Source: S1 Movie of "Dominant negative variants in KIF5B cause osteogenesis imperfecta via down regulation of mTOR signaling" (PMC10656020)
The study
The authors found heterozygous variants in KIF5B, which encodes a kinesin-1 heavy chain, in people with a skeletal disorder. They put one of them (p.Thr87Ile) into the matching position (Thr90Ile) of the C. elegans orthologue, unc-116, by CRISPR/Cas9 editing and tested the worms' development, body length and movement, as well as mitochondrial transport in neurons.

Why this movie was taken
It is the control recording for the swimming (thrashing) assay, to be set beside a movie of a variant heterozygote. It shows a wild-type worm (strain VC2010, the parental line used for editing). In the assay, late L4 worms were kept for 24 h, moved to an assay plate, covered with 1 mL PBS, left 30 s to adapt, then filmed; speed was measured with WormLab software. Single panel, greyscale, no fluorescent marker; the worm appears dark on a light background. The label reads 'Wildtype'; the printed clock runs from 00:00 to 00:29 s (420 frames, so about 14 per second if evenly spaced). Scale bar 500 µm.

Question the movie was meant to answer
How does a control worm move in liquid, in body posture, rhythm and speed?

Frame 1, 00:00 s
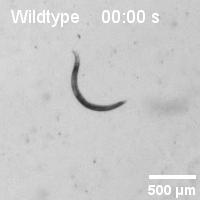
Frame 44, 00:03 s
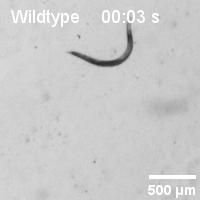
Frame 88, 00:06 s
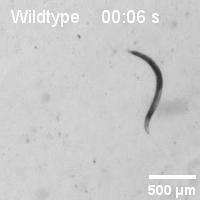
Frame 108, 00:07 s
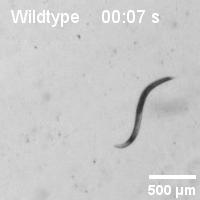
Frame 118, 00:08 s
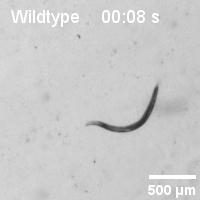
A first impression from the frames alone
A deeper bend makes its own stroke longer, on one side only. Seen in frames: cycles with deeper turn-side bends last longer (rank correlation about 0.9 overall, and 0.86 before 24 s). The extra time falls in the deep stroke, from about 0.26 s to 0.34 s or more, and shallow strokes return at once to 0.52-0.55 s cycles. Inference: if the reversal waited for a fixed bend depth, depth would not vary this way. Depth and time rising together suit prolonged drive to one side, a delayed curvature-triggered switch, or a limited bending speed set by muscle and fluid. The relation also makes fatigue an unnecessary explanation for the slower rhythm after 24 s.

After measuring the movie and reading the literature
Deeper turning bends in one swimming worm last longer
In one normal swimming worm, bends toward the side it was circling to reached nearly the same peak speed at any one body region whether they ended shallow or deep, but deep ones went on longer and lengthened the cycle, while bends to the other side showed no such link.

What is missing comes first: this is one worm in one 30 s film, no other film could test it (0 of 1 usable), and nothing here tests a cause.

The control worm swims at about 110 cycles per minute, normal for the paper's wild type, while circling through about 1014 degrees, toward the side of its deeper bends. The first reader noticed that deeper turn-side bends come with longer cycles. Midline tracking confirms it. Mid-body depth and period correlate at 0.89 over 52 cycles; 17 of the 18 deepest cycles are longer than the median, and depth and period change together in 43 of 51 neighbouring pairs, so slow drift does not make it.

Timing half-strokes between straight postures is unsafe, since a constant-period oscillator with a wandering bias gives equally high values. Measured by period, the link survives on one side only: over the same depths it is 0.59 on the turn side and -0.15 on the other.

Rise time grows with depth (0.90), and about three quarters of the extra mid-body time is there. The return is unchanged in front (0.17) but lengthens toward the tail (0.71). Peak bending speed is unrelated to depth in the anterior, middle and posterior body. The whole-body bend is an exception: its speed does rise (0.43), perhaps because more of the body bends together, which I did not test. A positive control in which depth varies through stronger drive on a fixed clock gives a speed correlation of 0.81 and almost none with period, so such a change would have been seen locally.

The best reading is that this worm grades its turn mainly by how long it keeps bending. A drifting reversal threshold and a drifting timer both reproduce the pattern in a model built on a published oscillator, so the film cannot choose; the model also wrongly lengthens the anterior return. A bias shift is present too, because deep bends are followed by shallower opposite ones.

The last inference, that fatigue is unnecessary, is too strong. At matched depth, six late cycles average 0.607 s against 0.578 s for 16 early ones (p=0.017).

The source paper plots only thrashing speed and body length. The nearest opened work is the threshold-switched head oscillator; omega and delta turns in crawling are the nearest behaviour. What remains new is the graded one-sided relation in swimming, and two relevant papers could not be read.

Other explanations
1. Stronger drive with clock-timed reversal (10%). For: whole-body speed rises with depth (0.43). Against: a positive control sampled at 14 frames/s gives depth-speed rho 0.81 (0.72-0.89) and depth-period 0.06; data at mid-body 0.08 and 0.89. The oscillator version gives speed 0.79-0.94. My earlier fixed-threshold strong-drive model barely changes depth and is a weak test.

2. Speed limited by muscle and fluid (35% as the reason speed is constant; compatible with the best account). Against a general cap: return speed is higher (median 21.2 vs 18.9 rad/s) and rises with depth (0.67); recoil could explain that. Untested.

3. Offset or zero-crossing artefact (under 5% for period; it does inflate half-stroke durations).

4. Rolling out of plane (under 5%). Length and area do not change with depth (rho -0.19, 0.06).

5. Fatigue or late state change (30% as an added effect). 9 of 9 late cycles lie above the early straight line, 8 of 9 above the early curved fit; at matched depth period is 0.578 s (16 early) vs 0.607 s (6 late), p=0.017, rise and fall both longer. The claim that depth makes fatigue unnecessary is not supported; the cause of the late slowing is unknown.

6. Fixed bend-depth switch: excluded in strict form (peak depth 1.25-2.89 rad).

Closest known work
Nearest opened: PMC8560089: head bending as a threshold-switched relaxation oscillator, unequal bending and unbending times, amplitude up and frequency down with viscosity. Same: switching framework. Differs: averaged cycles and external load; no cycle-by-cycle one-sided relation in the passages read.

PMC5030097 (opened): delta turns exceed omega turns in amplitude and differ in completion time; one-sided curvature pulse. Differs: crawling, discrete turn classes.

PMC3391229 (opened): crawling turns as jumps in amplitude, wavevector and phase; leaves swimming turns open.

PMC4102393 CeleST (opened): scores asymmetry, stretch and rate in swimming; no depth-duration link in passages read.

Also opened: PMC6010301 (SMD neurons and circling), PMC4854516 (RME neurons and head-bend amplitude), PMC7819614 (steering model), PMC4653917 (curve avoidance).

Left as new: within one swimming worm, ordinary turn-side strokes are graded in depth with duration at nearly constant local peak speed. Kim 2011 'The shallow turn of a worm' and Srivastava 2009 were seen only as references and may hold it.

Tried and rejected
Zero-crossing half-stroke durations: rejected as proof. Fixed-threshold strong-drive simulation: replaced by a fairer clock-timed control. Reading the switch point from where speed halves: rho 0.21-0.50 with peak depth, too coarse at 14 frames/s. Head-window cycles around frames 30-46 dropped because the label hides the head. Variant cycle analysis: not possible.

